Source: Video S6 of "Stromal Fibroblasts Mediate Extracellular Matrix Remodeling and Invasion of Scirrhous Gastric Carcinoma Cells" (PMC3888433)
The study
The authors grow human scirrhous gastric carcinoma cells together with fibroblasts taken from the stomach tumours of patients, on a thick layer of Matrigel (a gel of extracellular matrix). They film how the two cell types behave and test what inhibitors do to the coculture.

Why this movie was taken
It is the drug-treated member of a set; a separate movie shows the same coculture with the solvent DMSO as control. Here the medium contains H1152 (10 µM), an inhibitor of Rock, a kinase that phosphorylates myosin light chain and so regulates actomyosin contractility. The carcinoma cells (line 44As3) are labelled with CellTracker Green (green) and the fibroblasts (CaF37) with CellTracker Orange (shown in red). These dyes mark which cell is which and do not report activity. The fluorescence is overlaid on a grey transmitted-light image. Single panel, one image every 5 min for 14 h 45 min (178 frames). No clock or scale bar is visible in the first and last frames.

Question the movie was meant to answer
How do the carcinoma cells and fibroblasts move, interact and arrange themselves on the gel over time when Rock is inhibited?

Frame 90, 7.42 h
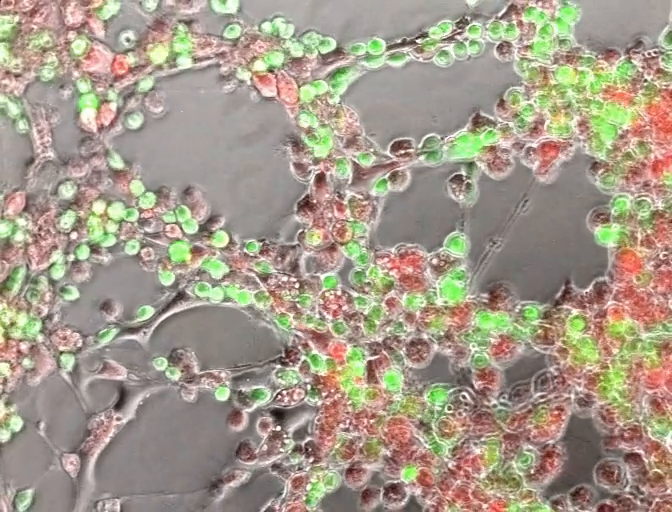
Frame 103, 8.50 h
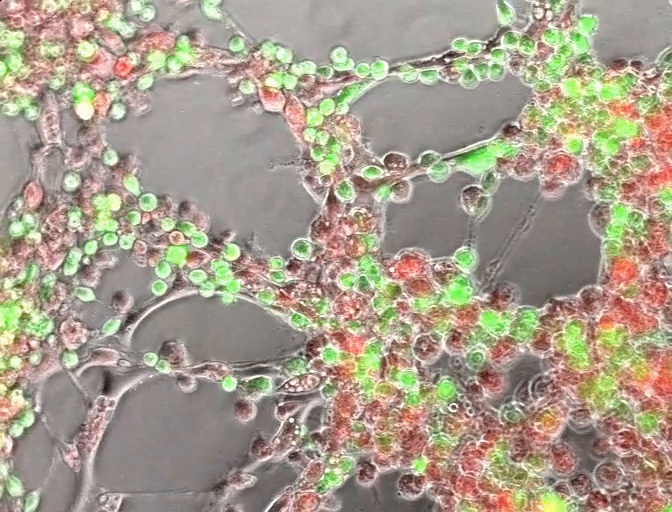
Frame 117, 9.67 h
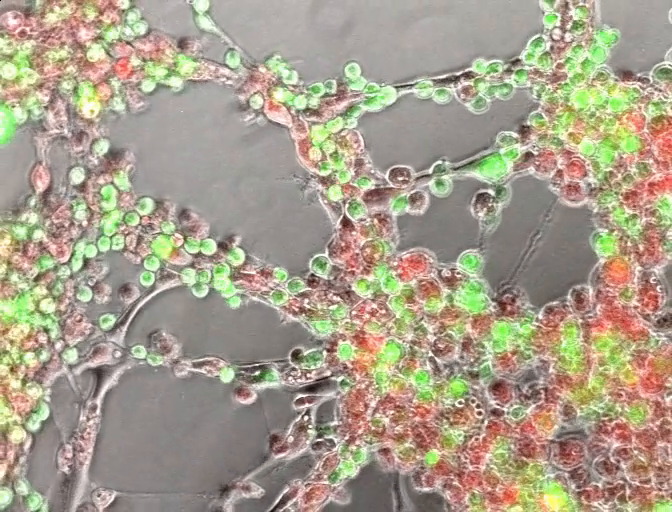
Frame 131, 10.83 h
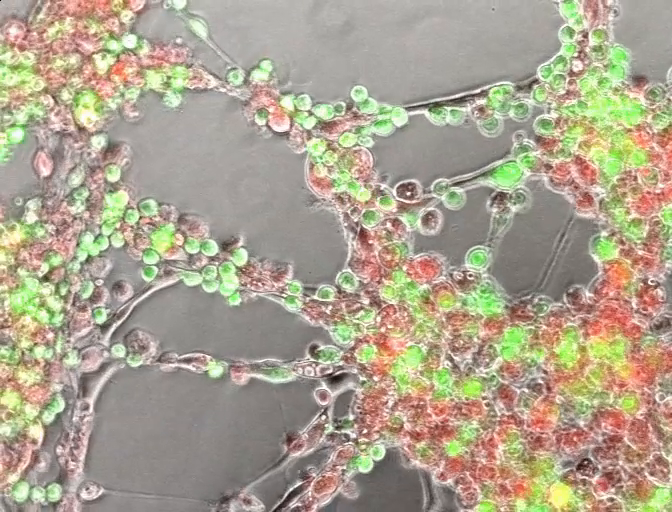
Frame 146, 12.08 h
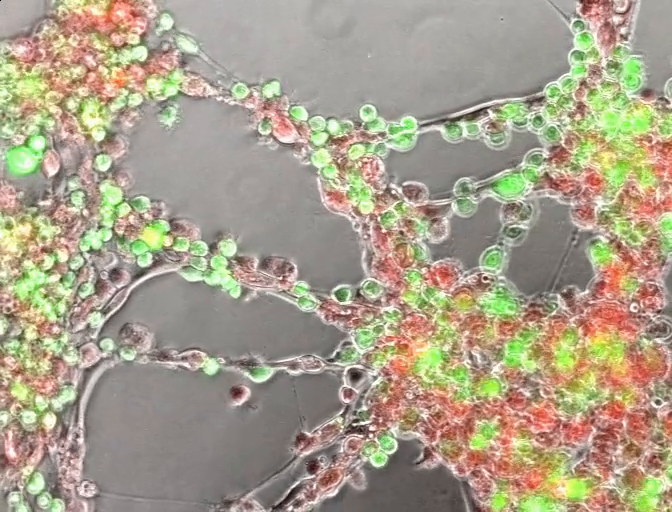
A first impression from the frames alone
The culture resolves into two competing gathering centres joined by converging spokes. One connected mesh at about 7 h ends as two dense sites moving apart, with bridges straightening between them and several strands converging on the central mass. The upper bridges descend as a unit from about 7 h, the central mass joins near 9.7 h and the left islands draw together after about 11 h, so gathering recruits tissue in steps. Aster-like alignment between contracting centres is known for fibroblasts on pliable matrices. Its persistence under H1152 suggests residual Rock activity, Rock-independent myosin or crawling traction. Slow pull-in may leave several centres where faster pull-in leaves one, but this is a guess from one field per condition.

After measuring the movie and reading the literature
Drugged coculture shrinks into two linked clumps
With Rock inhibited, the mixed cancer and fibroblast sheet in the one field filmed still pulls inward into two clumps joined by strands; the clumps do not move apart, only the gap between their edges widens, and the linked flat-clump endpoint is already shown in the paper.

Untested first: the cause. There is one H1152 movie, no beads or myosin read-out in it, and seeding is not matched to the controls, so nothing here shows which force gathers the cells or that the drug sets the number of centres.

Seen: the sheet gathers into a large lower-right mass and a smaller left column, joined by strands. Both contract locally at roughly 10 % of area per hour from about 6 h, so pull-in continues in 10 µM H1152.

Two parts of the first description fail. The centres do not move apart: 4 of 4 left-to-core pairings change by only -0.8 to +0.5 % per hour over 7.8 h, with two tracker settings. The gap widens, 253 to 368 px, because the near edge of the mass is drawn into its core. Gathering is also not generally stepwise: the upper bridge descends steadily at about 12 px/h from 6 h. The late drawing together of the left islands is real (182 to 122 px, mostly after about 11 h), and partly fed from outside the field.

Nodes with converging strands or chains occur in 3 of 3 cocultures without Rock inhibitor and so are not a drug effect. In those, 7 of 7 tracked pairs close, at 6 to 15 % per hour; one DMSO value depended on the tracker setting and was confirmed by eye. The simplest reading, inferred, is a normal intermediate of gathering that lasts longer when contraction is weaker.

Evidence against a strong form of this: the left islands under the drug close at 4.2 % per hour; local strain is not clearly below DMSO at 2 to 8 h; and the drug pairs start farther apart than the control pairs. Uneven seeding, visible in frame 1, or pulls from outside the field could set the spacing. That slow pull-in leaves several centres is contradicted by the paper's control panels, which show several foci per field.

The paper already describes flat clusters interconnected by multicellular extensions, with migration preserved and compaction impaired, and shows the network at 2 days in Fig. 4A with reduced myosin light chain phosphorylation. The nearest independent paper, PMC6834294, reports that Matrigel patterning slows under Rock or myosin inhibition and depends on seeding density. What is left as new is a pair of numbers from one field. Matched, tiled, bead-loaded gels under H1152, filmed for 2 days, would show whether merging is slower or only looks so at this spacing.

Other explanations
1) Seeding sets number and spacing of centres. For: frame 1 is already denser on the right and the drug field is denser than S1 or S4; PMC6834294 reports that density decides between isolated clusters and networks. Against: nothing here excludes it. 0.5 as a main contributor (compatible with the best explanation).
2) Balance of pulls from tissue outside the field holding the centres. For: tissue enters from above on the left and the right mass reaches the frame edge. Against: untestable in one field. 0.35 as a contributor.
3) Crawling along strands instead of tissue tension. For: paper says cells still migrate and protrude. Against: bridge and attached cells shift together, though this is not decisive. 0.2 as main cause.
4) Slow pull-in gives several centres, fast pull-in one (first reader). Against: Fig. 4A DMSO shows about five separate foci, Figs S1B and S4 several, S1C many per well; the apparent single focus in S5 is a field that tissue leaves to the left. 0.07.
5) Drift, focus or splicing. Excluded for relative distances. Below 0.03.

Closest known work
PMC3888433 (source, text and figures opened): same linked flat clusters; lacks gathering kinetics. PMC6834294 (opened, passages), nearest independent paper: on Matrigel several cell types condense into clusters and strands with cells and gel moving together; density decides network or isolated clusters; Rock or myosin II inhibition slows A431 hole expansion (30 µM Y27632 estimated 6-fold lower contractility). Different: hole size rather than centre spacing, and not this coculture. PMC6590889 (opened, passages): fibroblasts speed aggregation and coalescence of breast cancer cells in Matrigel; no Rock test in passages returned. PMC5338862, PMC4366230, PMC10805323, PMC7387529: abstracts only. Left as new: only the numbers for local contraction with near-constant spacing in one field.

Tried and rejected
Whole-field linear fit of velocity: sink position wandered because there are several centres; not used for timing. Occupied area (0.90 to 0.64 H1152; 0.81 to 0.12 DMSO) not used as a rate, as tissue leaves the DMSO field. Late DMSO strain (-0.7 and +11.2 %/h at 9.9 and 11.9 h) judged unreliable: saturated mass near the field edge; this means no late drug-versus-DMSO strain comparison. A two-frame tracker setting lagged in DMSO (-3.8 against -11.9 %/h) and was checked by eye. First strain script returned nothing. My first wording, centres keep a fixed spacing and merging is uncoupled, was narrowed because the left islands close. Bead motion under H1152 and bridge straightness: not testable / not measured.

